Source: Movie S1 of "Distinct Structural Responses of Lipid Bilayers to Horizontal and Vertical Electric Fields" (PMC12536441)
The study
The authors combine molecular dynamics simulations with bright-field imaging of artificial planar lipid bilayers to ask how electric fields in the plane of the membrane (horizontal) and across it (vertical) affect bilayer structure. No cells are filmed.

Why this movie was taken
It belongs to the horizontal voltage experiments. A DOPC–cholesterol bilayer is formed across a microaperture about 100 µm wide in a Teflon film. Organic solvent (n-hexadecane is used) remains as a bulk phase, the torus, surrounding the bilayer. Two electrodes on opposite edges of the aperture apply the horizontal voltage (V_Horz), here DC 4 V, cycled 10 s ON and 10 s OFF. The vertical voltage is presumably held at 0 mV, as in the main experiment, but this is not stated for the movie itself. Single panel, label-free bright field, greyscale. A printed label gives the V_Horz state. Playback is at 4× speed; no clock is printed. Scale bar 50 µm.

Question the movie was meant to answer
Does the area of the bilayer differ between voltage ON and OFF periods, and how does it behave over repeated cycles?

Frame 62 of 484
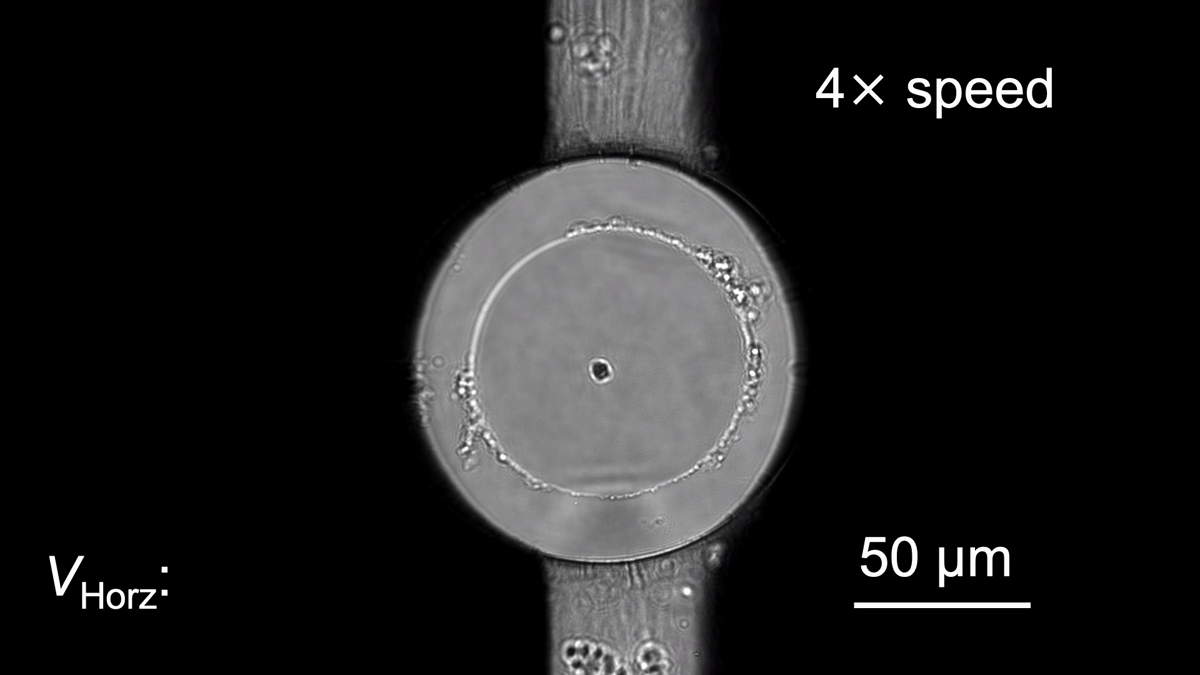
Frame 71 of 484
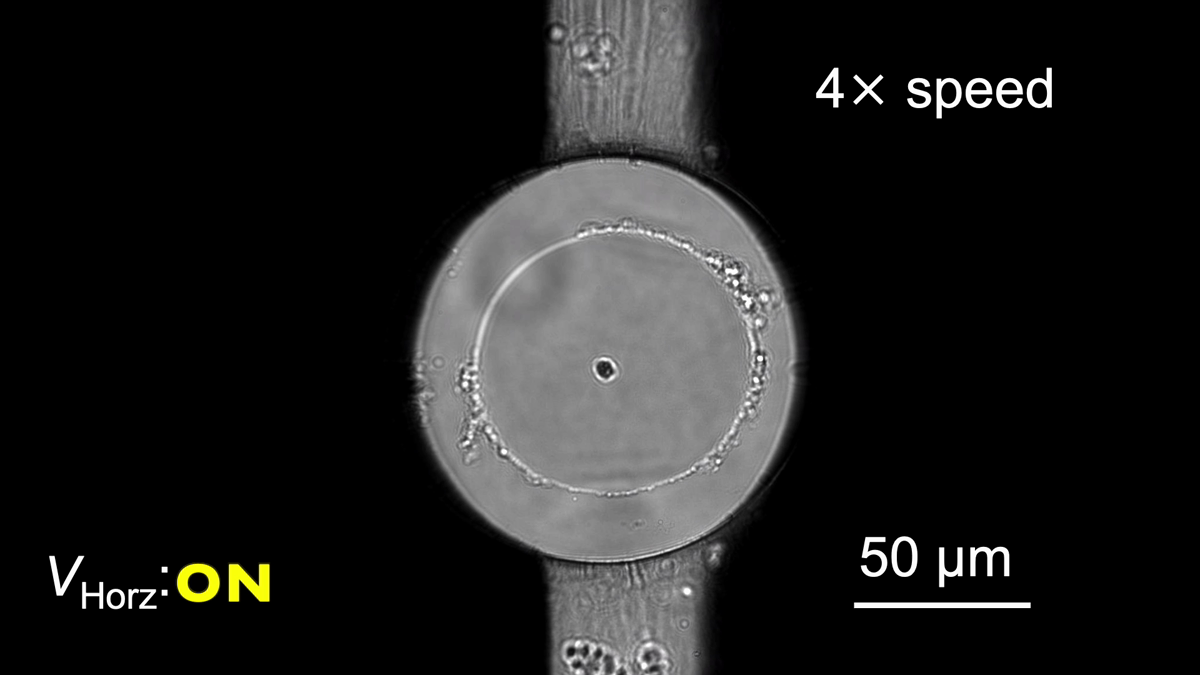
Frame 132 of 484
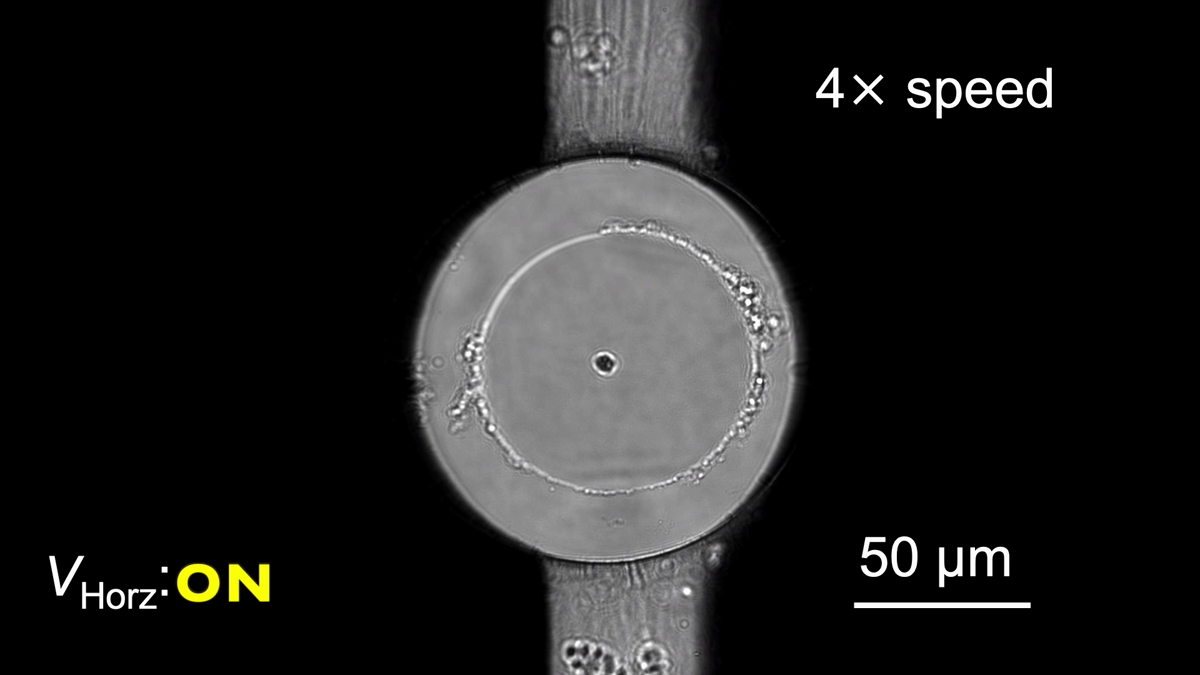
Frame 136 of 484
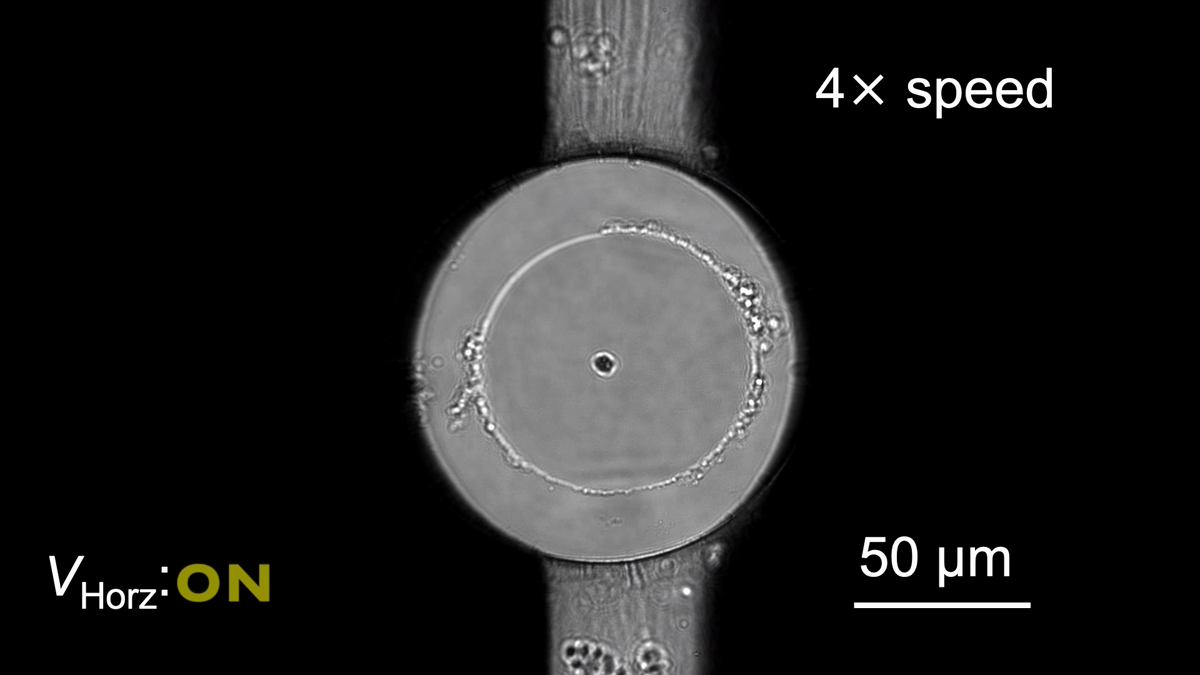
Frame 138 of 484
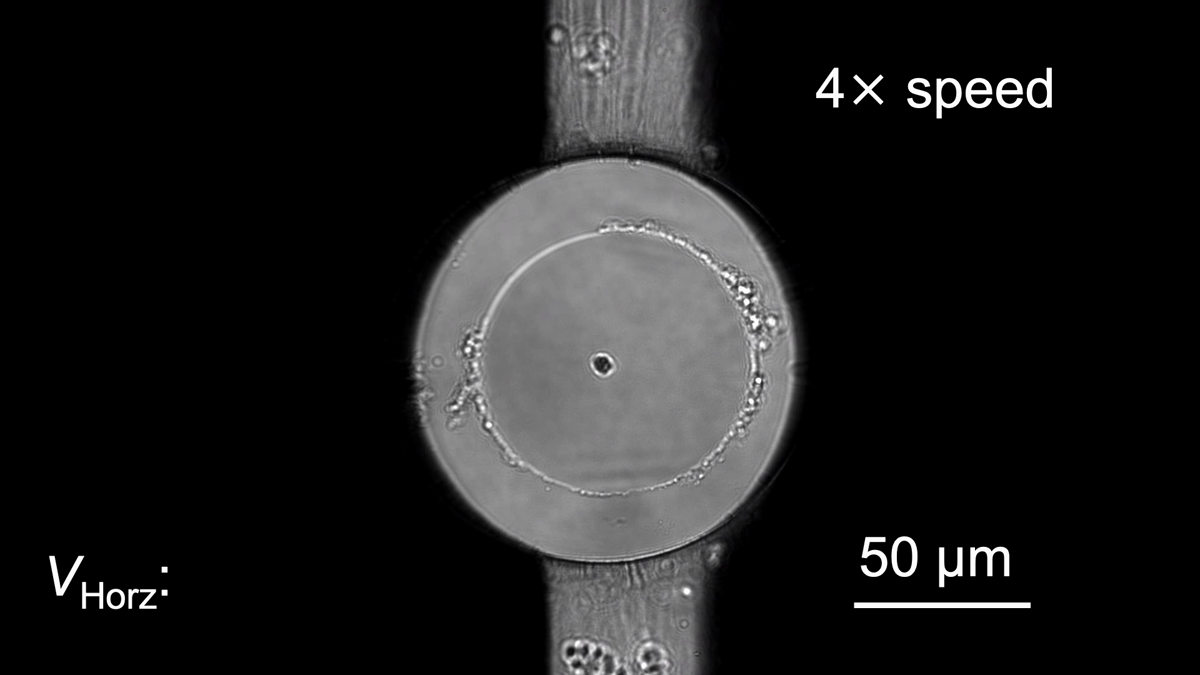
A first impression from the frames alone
One-handed circulation of the edge under a nominally straight DC field. Seen: beads turn clockwise around the edge in all three ON periods, moving in opposite directions on opposite sides. A weaker clockwise creep exists in the first OFF period. Known: a uniform field along a mirror-symmetric aperture should give mirror-symmetric flow, not net rotation. Inference: something breaks the symmetry, such as electrode misalignment, uneven charged bead clusters, an off-centre bilayer, or rotating bath convection. Rotation is not explained by simple electrophoresis or by the area response.

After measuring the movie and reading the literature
Bilayer rim turns one way when voltage is on
In one artificial membrane, the bead-studded rim turned clockwise by about 8 to 13 degrees in each of three periods of steady sideways voltage, far faster than its slow creep with the voltage off, so the turning added up over the cycles.

First, the limits: this is one membrane at one polarity. The tests that would settle the cause (reversed or alternating voltage, a current record, a second membrane) cannot be run here.

The film shows a lipid membrane in a hole, ringed by a collar of leftover oil. Aggregates along the border act as markers. The authors used the movie to show that the membrane shrinks under a sideways voltage.

The border also turns. Across each of three ON periods, 12 of 12 markers went clockwise, by 13.3, 11.1 and 7.8 degrees once sideways shift was removed. A second method without bead picking gave 12.6, 10.1 and 7.6 degrees, with exceptions only in the bare arc that has no markers. Late in each ON period, with no correction at all, circulation is about five to seven times the sideways shift and again 12 of 12 markers go clockwise. Fixed parts of the chip stayed within 2 pixels. The first reader's observation stands.

Three results complicate it. The rim creeps clockwise without voltage too, at 0.1-0.26 degrees per second against 0.6-1.0 when ON, and the ON rate falls with each cycle. At each switch-off the rim swings partly back, but this is mixed with a larger sideways shift: in a fixed frame, 4, 5 and 4 of 12 markers still move clockwise. A particle near the centre does not turn with the ring. So rotation is shown for the border only.

Contraction does not easily explain the steady part: late in ON the area changes by under 1% while the rim turns 2.7-5.0 degrees. Bath drift is an unlikely cause, since blurred objects cross both ways regardless of voltage, though they are few. The likeliest cause is a field-driven flow in the oil collar or nearby water; this is inference. The reader assumed that the device is mirror-symmetric. It need not be: the electrodes have opposite roles, and the membrane stands upright, so gravity acts in its plane. By symmetry those two facts already allow rotation. Whether they cause it is untested.

The paper, its supplement, Fig. 4 and the contents graphic deal with area only, although bead clusters visibly sit at different angles between panels. The nearest paper that I opened explains rotation of suspended water films under two crossed fields. What remains new is a bilayer border turning with a single applied in-plane voltage. I found no such report in open papers, but could not read the group's primary device paper.

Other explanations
1. Pre-existing clockwise drift or convection, sped up by the voltage (heating or reduced friction): about 15%. For: every late-OFF slope is also clockwise. Against: bath objects cross fast, up and down, in ON and OFF alike; few objects, so a weak test.
2. Geometric coupling of contraction to rotation: about 12%. For: fast swing and centre shift share a seconds-long time scale, and swing-back is mixed with translation. Against for the steady part: late-ON area changes by only 0.7-0.8% while the rim turns 2.7-5.0 deg.
3. Liquid-film-motor torque from two crossed in-plane field components: about 10%. For: one fixed sense is predicted. Against: no second field is known here.
4. Rigid translation alone: under 2%, late-ON m0 is about 5-7 times m1.
5. Quincke-type rotation: about 2%; needs R/S<1, while water within oil is expected to be the reverse (inference).
6. Stage drift, tracking or editing: under 1%.
The remainder is unknown.

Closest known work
Nearest opened: PMC8630192, liquid-film motor theory. Same: a thin suspended film, DC fields, rotation in a fixed sense. Differs: water film, two deliberate crossed fields, no bilayer, torus or bead ring. What is left as new: rim rotation in a lipid bilayer device with only an in-plane voltage between two electrodes, with creep between pulses.
PMC7603096 (opened): droplet electrohydrodynamics and Quincke rotation, including particle-covered drops; free drops, and the conductivity order is the reverse.
PMC9501126 (opened in passages): the same group's lateral-voltage bilayers; passages read concern fabrication and channel activity.
PMC9394343 (not opened, abstract opening): electro-rotation of a dimer in non-uniform fields.
Ten searches of open titles and abstracts found no report of rim rotation. The group's primary device paper (Faraday Discuss. 2022, cited) was not available to me, so it may mention such motion.

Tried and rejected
Rotation of the membrane interior: not shown. The dark central particle wandered from about -38 to +80 deg and mostly turned the opposite way to the ring in ON1 and ON2; it may not be embedded. A pure rotational swing-back at OFF: narrowed, because translation is the larger part in a fixed frame. Torus counter-rotation: only one spot; the lower torus spot moves with the ring in ON and over-returns in OFF, and its late track is insecure. Ellipse fits are corrupted when blurred objects pass. SE2 track jumped and was dropped. The exponential fit to the centre shift failed for ON1; the OFF3 kinetic fit is poorly constrained. Sector method is uninformative in the bare arc. Turning between 0.5 V and 2 V in Fig. 4c: ambiguous, dropped.

